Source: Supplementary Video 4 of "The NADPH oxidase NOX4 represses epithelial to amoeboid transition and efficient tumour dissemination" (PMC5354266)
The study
The authors change the level of NOX4, an enzyme that produces reactive oxygen species, in human hepatocellular carcinoma cell lines by silencing or overexpression, and test what this does to cell adhesion, cell shape, migration and invasion.

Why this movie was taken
It is the control half of a pair; the other movie shows SNU449 cells overexpressing NOX4. The label in the first frame reads "SNU449 Control". According to the methods, the overexpression controls received an empty lentiviral vector (LentiORF-RFP). Cells were seeded on top of a thick, pliable layer of collagen I/Matrigel and filmed by time-lapse video microscopy with a 10x objective. It is a single panel in greyscale transmitted light, apparently phase contrast; no fluorescent marker is shown. Individual cells in such movies were tracked by hand to measure speed and distance. Frame interval, total duration and scale are not stated, and no clock or scale bar is visible in the supplied frames.

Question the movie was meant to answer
How do individual SNU449 control cells behave and move on this soft matrix, as a baseline for comparison with cells overexpressing NOX4?

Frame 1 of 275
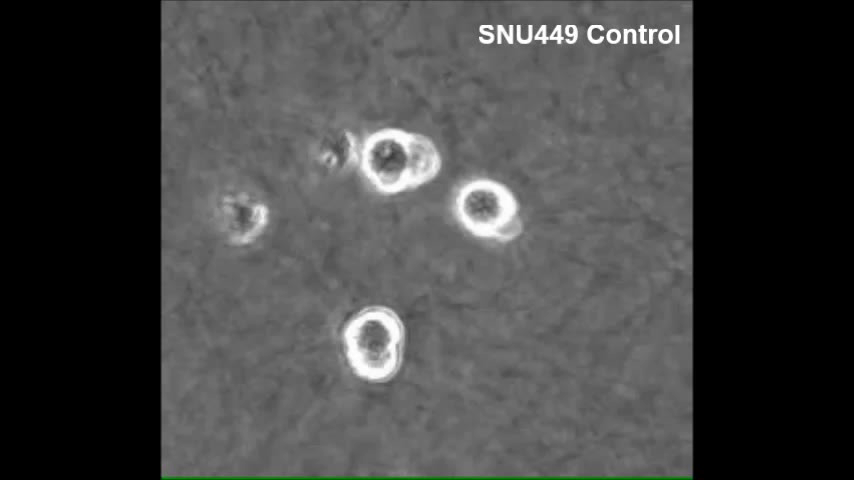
These are SNU449 cells, a human hepatocellular carcinoma line, carrying an empty vector and resting on a thick, pliable collagen I/Matrigel bed. To move, such a cell grips collagen and laminin through integrins, and actomyosin turns that grip into traction. On a soft gel, adhesions tend to stay small, so cells can switch between adhesive, protrusive crawling driven by actin polymerisation and a rounded mode in which cortical contraction drives blebs. NOX4-derived oxidants can influence this balance through Rho-family GTPases and adhesion signalling. This movie sets the baseline with NOX4 at its normal level: how much do cells spread, protrude and travel?

At the start the cells are essentially unspread. Three are tall and rounded, which gives them intense phase halos, and none shows a flat lamella or elongated tail. Cortical tension probably outweighs adhesion for now, whether because they were recently seeded or because the matrix is soft. Two of them bear a smooth, pale, organelle-poor lobe on one side, which looks like a large bleb, though a still cannot show whether it is growing or retracting. The third is oval and slightly notched. Two dimmer, granular bodies may be damaged cells or cells lying at another depth in the gel.

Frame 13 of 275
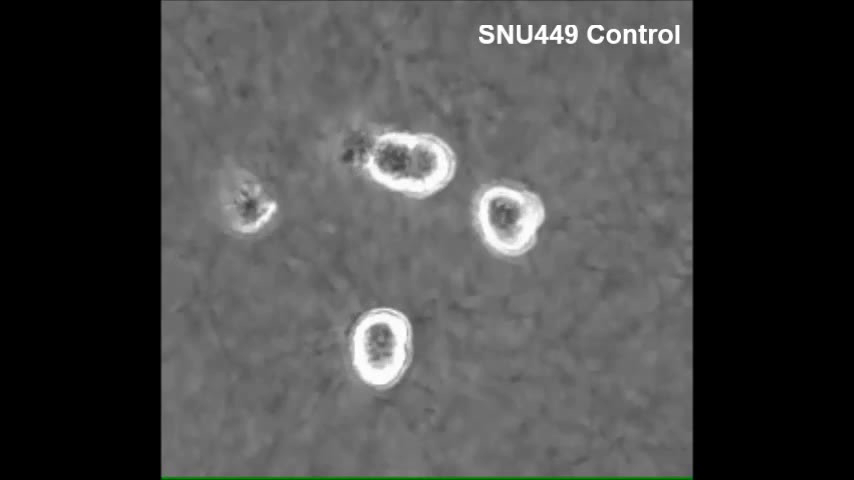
Two cells push body contents into their lobes, which fits pressure-driven, bleb-like protrusion. In the upper cell, the pale lobe fills early with granular cytoplasm, and the cell becomes an elongated body with a shallow notch. Its far end advances while its rear barely moves once the drift shared by the whole field is discounted. Actomyosin contraction probably drives this flow, with a new cortex then stabilising the lobe. The two dark zones now separated by a paler band leave open late division or two apposed cells.

The right-hand cell is more dynamic: its small lobe broadens around the leading side, the body bulges into part of that space, and a lobe persists on the outer flank. The cell gains only a fraction of its diameter, so protrusion yields modest travel, perhaps because grip is weak. The lower cell smooths its notch slightly but essentially stays put. None has spread a flat lamella, so the rounded mode persists.

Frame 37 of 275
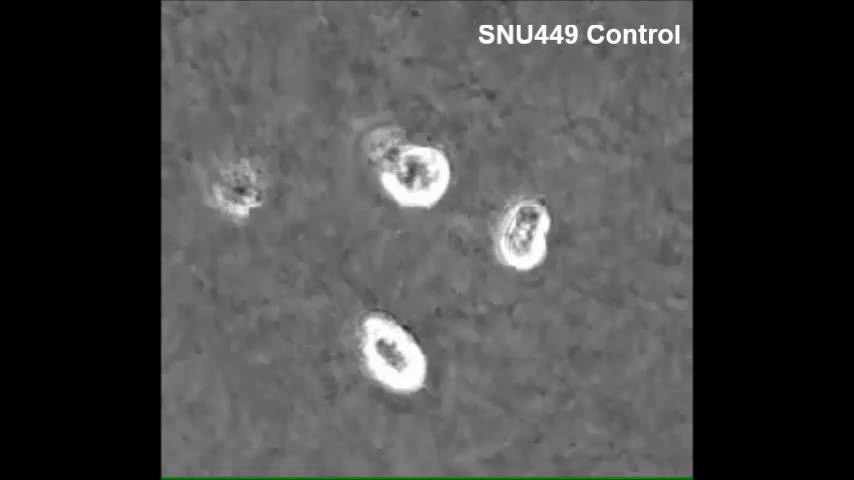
The three compact cells keep remodelling their shape with little net travel, and the rounded mode persists. The upper cell draws its elongated rear forward into the part that had advanced: its two dark zones merge and its notch disappears, then it becomes a teardrop and nearly a sphere. The merging argues against the late division left open earlier and fits a lobe-filling and rear-retraction cycle, probably driven by cortical actomyosin. Its taper points at the granular body behind it, which ends up closer, so the two may be physically attached. That body could be a neighbour, a remnant or part of the cell.

The right-hand cell fills its outer lobe with granular cytoplasm early and becomes a bean-shaped body, shifting only about a sixth to a fifth of its diameter over the gel. The lower cell tapers at one end, then narrows and tilts its long axis, perhaps an early sign of polarity, but shows no clear lamella. The isolated granular body travels farthest, by over a third of its diameter and away from the lower cell, without showing a protrusion, so it is probably loosely attached. It also loses its bright edge and turns ragged, which may mean deterioration, although a focus change could contribute.

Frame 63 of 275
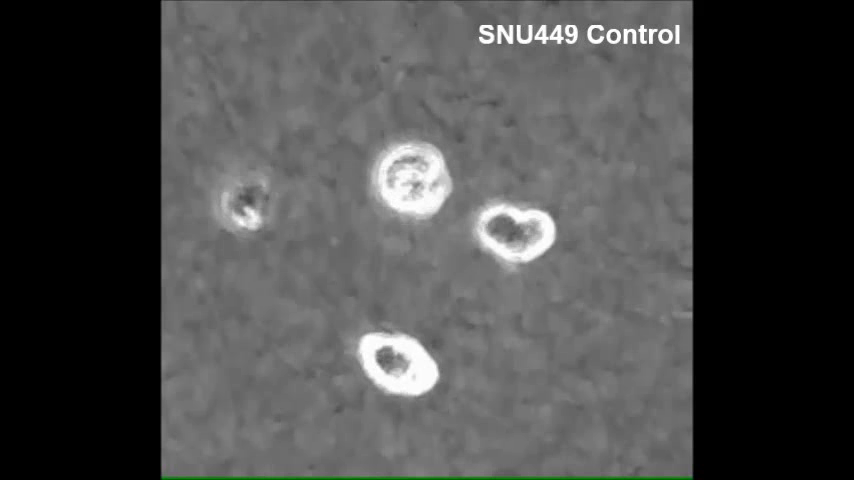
The right-hand cell completes a full rounding, protrusion and rear-retraction cycle. It abruptly becomes a sphere, then pushes a lobe through a narrow neck toward the upper cell. The lobe fills with dark, granular cytoplasm and widens as the opposite end draws in, leaving a bilobed body with its long axis turned by about a quarter turn. This fits cortical contraction driving cytoplasm through a locally weak cortex. The one-sided notch and continuous cytoplasm argue against completed division, and net travel is only a fraction of a cell length.

The upper cell takes its granular neighbour into its outline, so that body was probably its own lobe or an attached remnant, though overlap could hide it. The cell is now slightly broader with a textured interior, perhaps early flattening or surface blebbing, or a change of height. The lower cell swings its axis and loses its taper without protruding, weakening the earlier hint of polarity. The isolated body is more compact, so its raggedness may have been partly focus rather than deterioration.

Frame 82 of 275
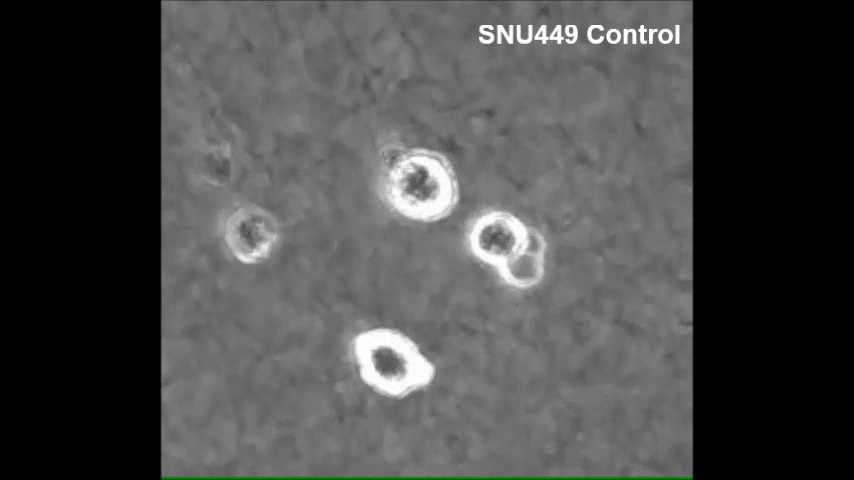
The right-hand cell withdraws its cytoplasm into one end and re-rounds while it blebs from its trailing flank. A faint bulge on its underside grows slowly at first. Then the cell abruptly loses its bilobed form: the dark, granular contents gather in a sphere at the end nearer the upper cell, and the bulge becomes a smooth, pale lobe joined by a second beside it. The pale interiors suggest fluid-filled membrane lifted off the cortex by contractile pressure. Earlier lobes of this cell filled with granular cytoplasm, but these have not, so they add little travel.

The upper cell contracts into a compact, bright-haloed body, which weakens the earlier suggestion of flattening. A small granular lobe then emerges at its edge, perhaps the body it had covered. The lower cell raises a brief bump, then widens and extends a blunt point from one end without advancing. The isolated body rounds up and shifts by over a third of its diameter, most of it in one step, possibly passive movement of a weakly attached cell.

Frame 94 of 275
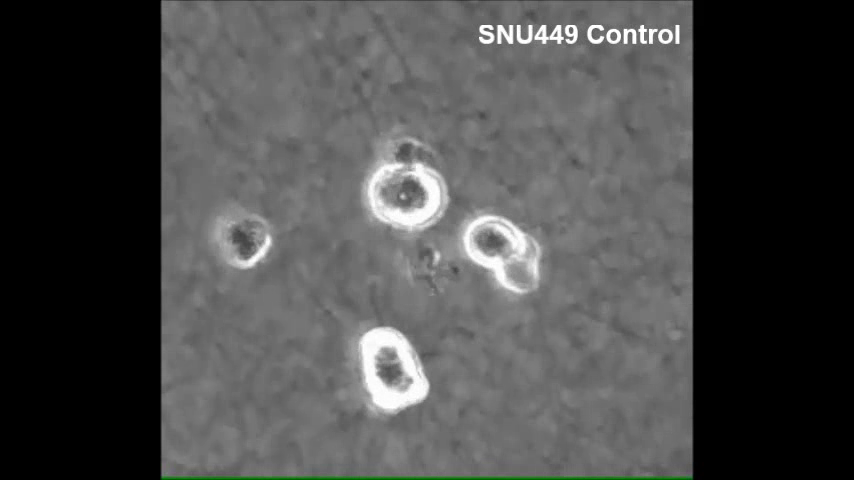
The lower cell withdraws its blunt point and redistributes its contents along a new long axis. The point narrows to a knob and is then quickly absorbed into a corner, while the body lengthens and the dark interior stretches with it. That fits a protrusion failing to gain grip, followed by cortical reshaping; the cell has barely travelled.

The upper cell rounds into a smoother sphere as its granular lobe enlarges and shifts around its edge. The cell may be rolling or pulling away from an attached remnant, so whether the lobe is its own remains open. The right-hand cell keeps its pale lobes, which neither fill nor retract across the whole interval. In other cells a bleb is typically drawn back within one to two minutes (PMC4632591). The time between images is not known here, but if it is minutes, these lobes outlast ordinary blebs, and slow cortical recovery or sealed-off, fluid-filled membrane is likelier. The compact body still reshapes slightly.

A ragged body appears abruptly between the cells and breaks into irregular clumps, just as a faint one near the isolated cell vanishes. Neither shows a crawling path, so loose debris drifting or settling is likelier than migration, and they may not be the same object.

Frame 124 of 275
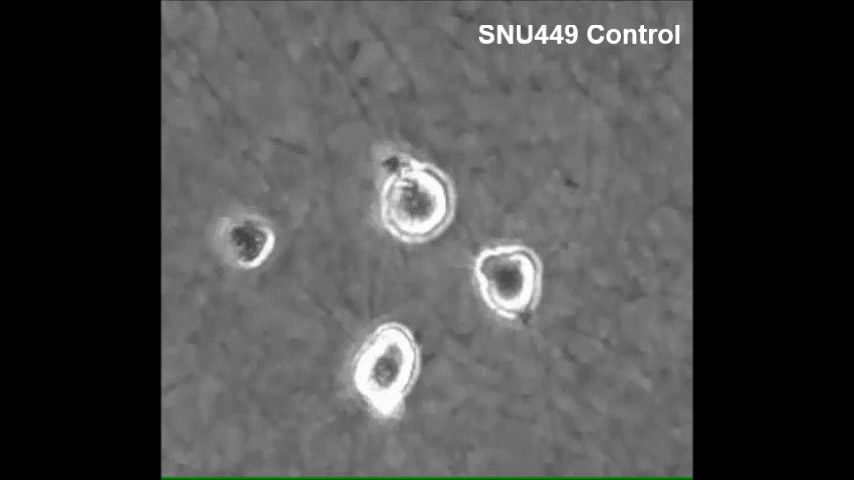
The right-hand cell takes back its long-lived pale lobes and moves toward the side they occupied. The lobes first draw together and sharpen to a point, and a short dark strand grows from that point into the gel. The lobes then shrink to a knob and merge with the body, which ends up beside the strand's base as the strand shortens. The cell gains about a quarter of its diameter, away from the upper cell, with a new shoulder on the opposite flank. This order, strand first and body after, fits a thin process that grips the matrix while cortical actomyosin reassembles in the lobes and pulls the membrane in. A matrix fibre drawn taut by the cell is possible, and adhering debris is less likely because the strand lengthens from the tip itself.

The lower cell re-forms its corner as a small bright knob at one pole and swings its axis without travelling. Faint straight lines now run from its opposite side into the gel, some of them toward the upper cell; they may be collagen drawn into alignment by traction, or very fine processes. The upper cell stays round while its granular body shrinks and swings back and forth around the edge, favouring a loosely tethered remnant. The isolated cell is unchanged.

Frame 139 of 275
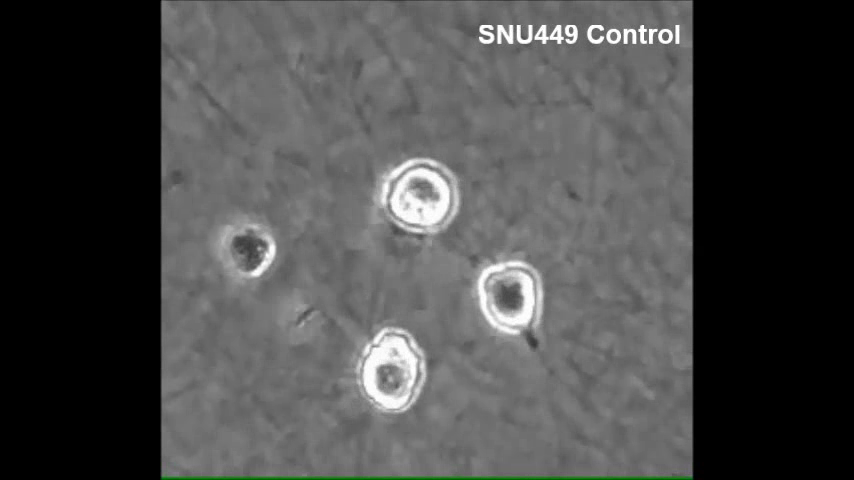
The rounded cells reverse their polarity instead of building on it. The lower cell takes back the bright knob at its pole, first shrinking it and then absorbing it. By the end, it raises a broad, notched cap at the opposite pole, the side from which the lines run into the gel. This probably means the cortex recovered at one site and yielded at another, so the axis flips with little travel.

The right-hand cell smooths away its new shoulder and becomes a compact, rounded wedge, almost stationary once the field's drift is discounted. The dark strand at its edge lengthens again and then shortens partly, still from the same pole. This second extension supports a thin process or a pulled matrix fibre over debris. A faint line also begins to show between this cell and the upper cell, perhaps collagen under tension.

The upper cell loses the granular body from its edge and shifts about a fifth of its diameter toward where it sat. A faint dark patch then appears beneath the opposite edge, so the cell may have passed over the remnant or rolled with it.

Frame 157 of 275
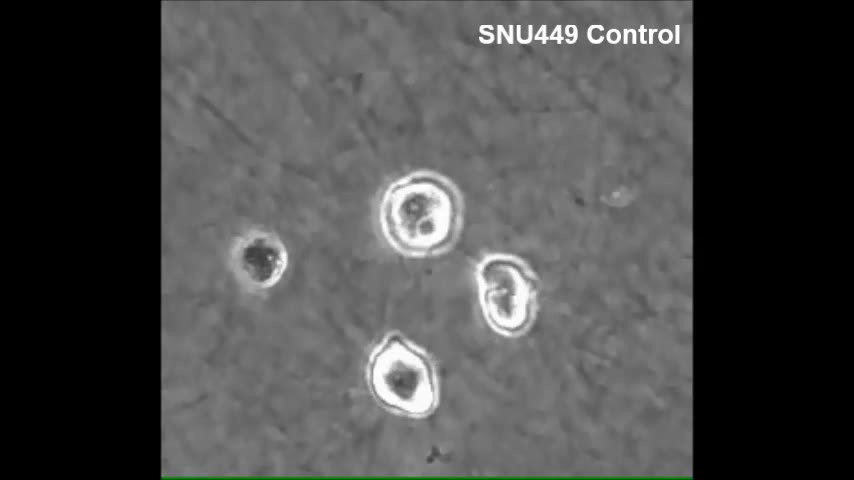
The right-hand cell repolarises and repeats its lobe-filling cycle toward the upper cell. The dark strand shrinks to a faint trace first, and a dark-based lobe then appears at the opposite pole, its tip on the faint line that runs toward the upper cell. Release at one end therefore precedes protrusion at the other. The lobe then broadens and fills with granular cytoplasm, making a waisted body whose constriction partly relaxes, leaving a curved bean with a one-sided notch. Contractile pressure probably drives cytoplasm through a local weak point in the cortex; the fused outline argues against division. Once field drift is discounted, the cell gains about a quarter of its diameter, undoing part of its earlier displacement. The strand's loss fits a retracted process or released matrix fibre better than debris, though overlap could hide it.

The lower cell sharpens its cap into a short point and becomes diamond-shaped without clear advance, so this tip has gained no useful grip so far. The upper cell stays round while its dark contents rearrange and a small ring-like, perhaps vacuolar, spot appears.

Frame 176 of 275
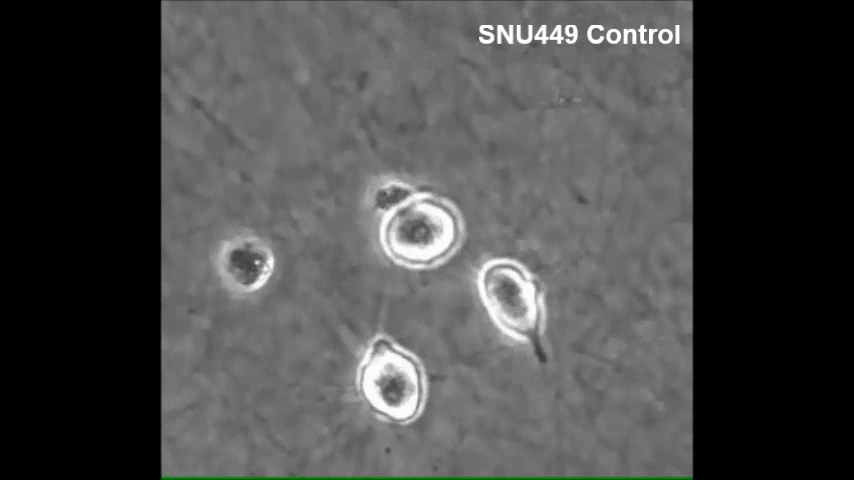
The right-hand cell swaps its bean form for a tapered, polarised one, the clearest polarity so far. It first contracts abruptly, gathering its dark contents at the end nearer the upper cell and raising pale lobes at the opposite end. That end then narrows, a dark strand lengthens steadily from its tip, and cytoplasm spreads back toward it. The cell thus repeats, at the same pole, the lobe-then-strand sequence it showed before. Growth from the tapering pole favours a thin adhesive process or tail over debris, though a pulled matrix fibre remains possible. The opposite end hardly moves, so this is elongation rather than travel.

The lower cell keeps its tip, which narrows into a knob set among the faint straight lines that radiate into the gel. Those lines were there before this tip formed, so the tip has grown out along them rather than made them. They may be collagen fibres under traction or very fine processes, so my earlier reading of no useful grip was probably too strong; still, the cell barely advances.

The upper cell shifts about a fifth of its diameter and uncovers its granular body, supporting the view that it had been hidden beneath.

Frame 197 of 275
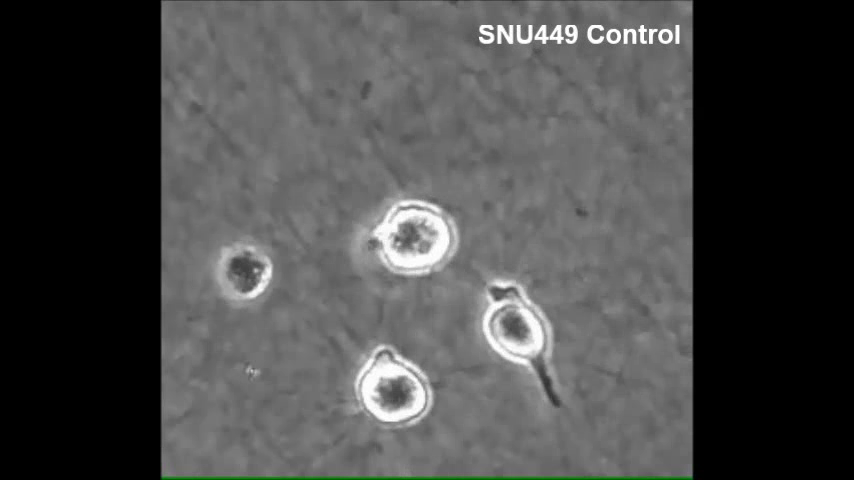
The right-hand cell turns its elongated shape into real travel, and its body moves toward the dark strand. It holds its taper at first, then abruptly draws in the opposite end and becomes a compact oval, while the strand lengthens to well over half as long as the body and its tip advances. With field drift discounted, the body gains roughly a quarter of its length. The strand therefore probably acts as a gripping leading process rather than the tail I allowed earlier, with actomyosin pulling the body after it, although matrix fibre could still contribute. A small dark-based lobe then appears at the trailing pole, perhaps a bleb or incompletely retracted rear.

The lower cell keeps its knob nearly fixed relative to the gel while its far end draws in, changing the diamond into a broad teardrop. This supports some anchorage at the tip, but yields little advance.

The upper cell hides its granular body, then shows a smaller one farther round its edge, again suggesting a loosely attached remnant. Its dark contents rearrange without clear travel.

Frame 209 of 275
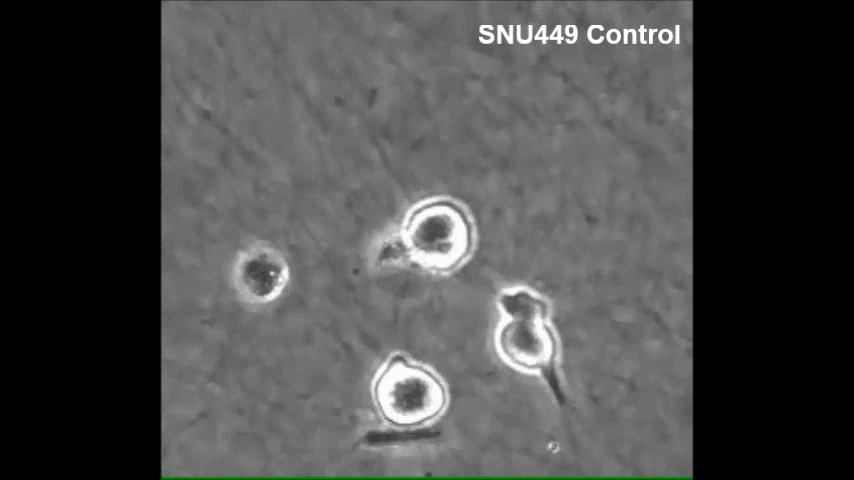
The right-hand cell reverses before its forward pull becomes sustained migration. The small lobe at its trailing pole widens and fills with granular cytoplasm, leaving a waisted, two-part body, while the opposite strand thins and shortens by roughly a fifth. Once field drift is discounted, the main body barely advances. This favours an expanding bleb over the incompletely retracted rear I allowed earlier. Contractile pressure probably found a weak cortical site away from the strand, as the strand's grip or tension eased. Continuous contents across the waist still argue against completed division.

The upper cell rounds up and shifts about a fifth of its diameter away from its granular body, uncovering more of it. The two remain in contact, so a tethered remnant is still likely. A faint, rounded, organelle-free patch now lies beside the granular body, either a thin bleb or a small flat sheet of the cell's edge. The lower cell only flattens its knob slightly, with little net travel.

A dark rod jumps and reorients between frames before lying beside the lower cell; this fits a loose fibre or debris, not a cell process.

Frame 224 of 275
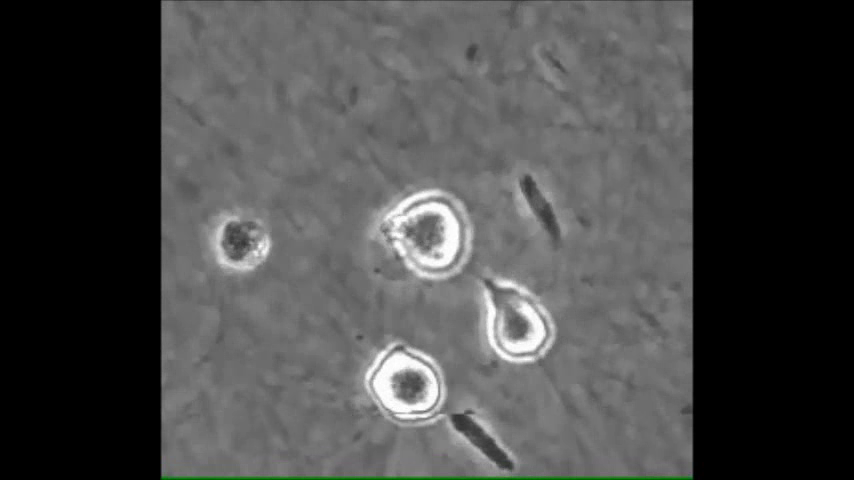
The right-hand cell reverses its polarity again. Its lobe first sharpens into a corner facing the upper cell, while the strand at the opposite pole thickens, so the grip loss I suggested earlier was at most temporary. Then the lobe abruptly collapses into the body, the strand thins and soon disappears, and a dark-based taper forms toward the upper cell. Cortical actomyosin probably gathered the contents inward, and the strand released its hold. A faint line joins the taper toward the upper cell; it could be a fine process or collagen aligned by traction. The body moves only slightly toward its neighbour.

The upper cell becomes a teardrop whose tip meets the granular body, with dark contents spreading toward it. The cell has either drawn the body in or extended over it, so it is less clearly just a loosely tethered remnant.

The lower cell flattens its knob without travelling. The isolated cell jumps about half a diameter, probably passively.

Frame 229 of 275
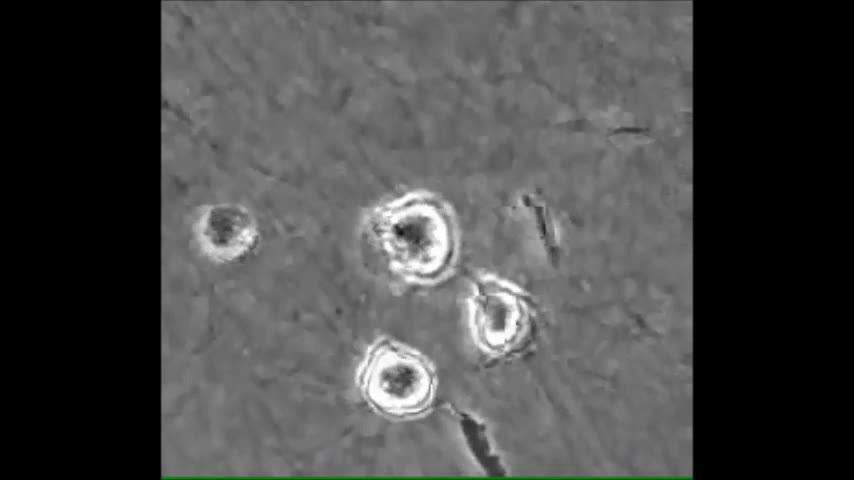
The right-hand cell keeps the polarity it has just acquired and probably draws its body toward its taper. This interval holds only two new images, so nothing can be said about pauses or sudden moves within it. All the cells shift together, which is partly field drift. Beyond that shared shift, the right-hand cell closes on the upper cell by up to about a fifth of its diameter, while its taper persists but shortens. This fits actomyosin pulling the body up behind an anchored tip, but block-shaped compression errors break up the outlines here, so the gain is tentative and the ragged rear cannot be read as blebbing.

The upper cell loses some of its teardrop shape, and darker contents lie beside the granular body. The two remain in contact, so whether the cell is absorbing the body is still unresolved. The lower cell keeps its corner and stays put, and the isolated cell moves slightly farther than the field, again without a protrusion. The dark rod next to the lower cell swings to a steeper angle without deforming the cell, supporting the reading of loose debris.

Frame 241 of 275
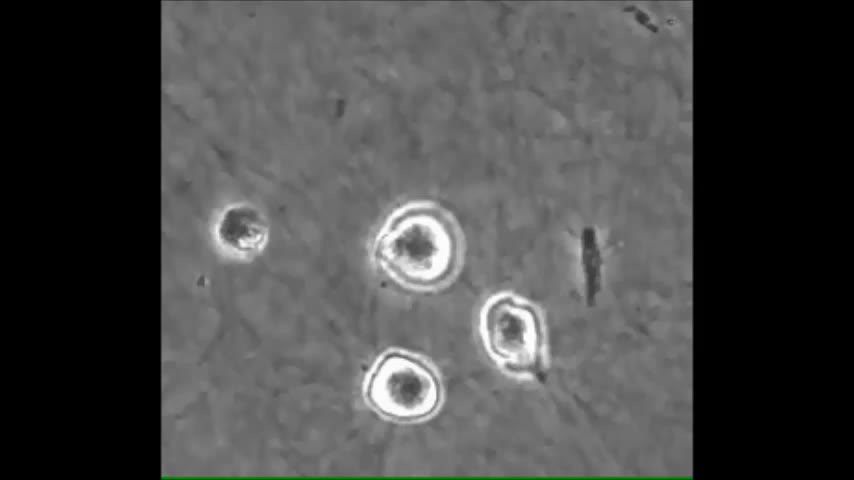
The right-hand cell reverses polarity again, and its recent approach to the upper cell does not last. It begins as a teardrop pointing at that neighbour. A dark tip then appears quickly at the opposite pole, making the cell a spindle, and the old taper rounds off. With field drift discounted, the body moves back by roughly a quarter of its diameter. Actomyosin probably pulls the cell toward the new grip as the old one releases. The new tip forms at the pole that carried the long strand, along faint lines in the gel that stayed there after the strand let go. Those lines may be collagen aligned by the strand's pull or retraction fibres it left behind; either would give the cell a ready track to grip again. The line toward the upper cell partly outlasts the taper, favouring matrix or a retraction fibre over an active process.

The upper cell rounds up and its granular body no longer stands apart, whether absorbed or covered. The lower cell softens its corner without travelling. The isolated cell shifts gradually toward the others by about a quarter diameter, without visible protrusion, so passive movement remains likely.

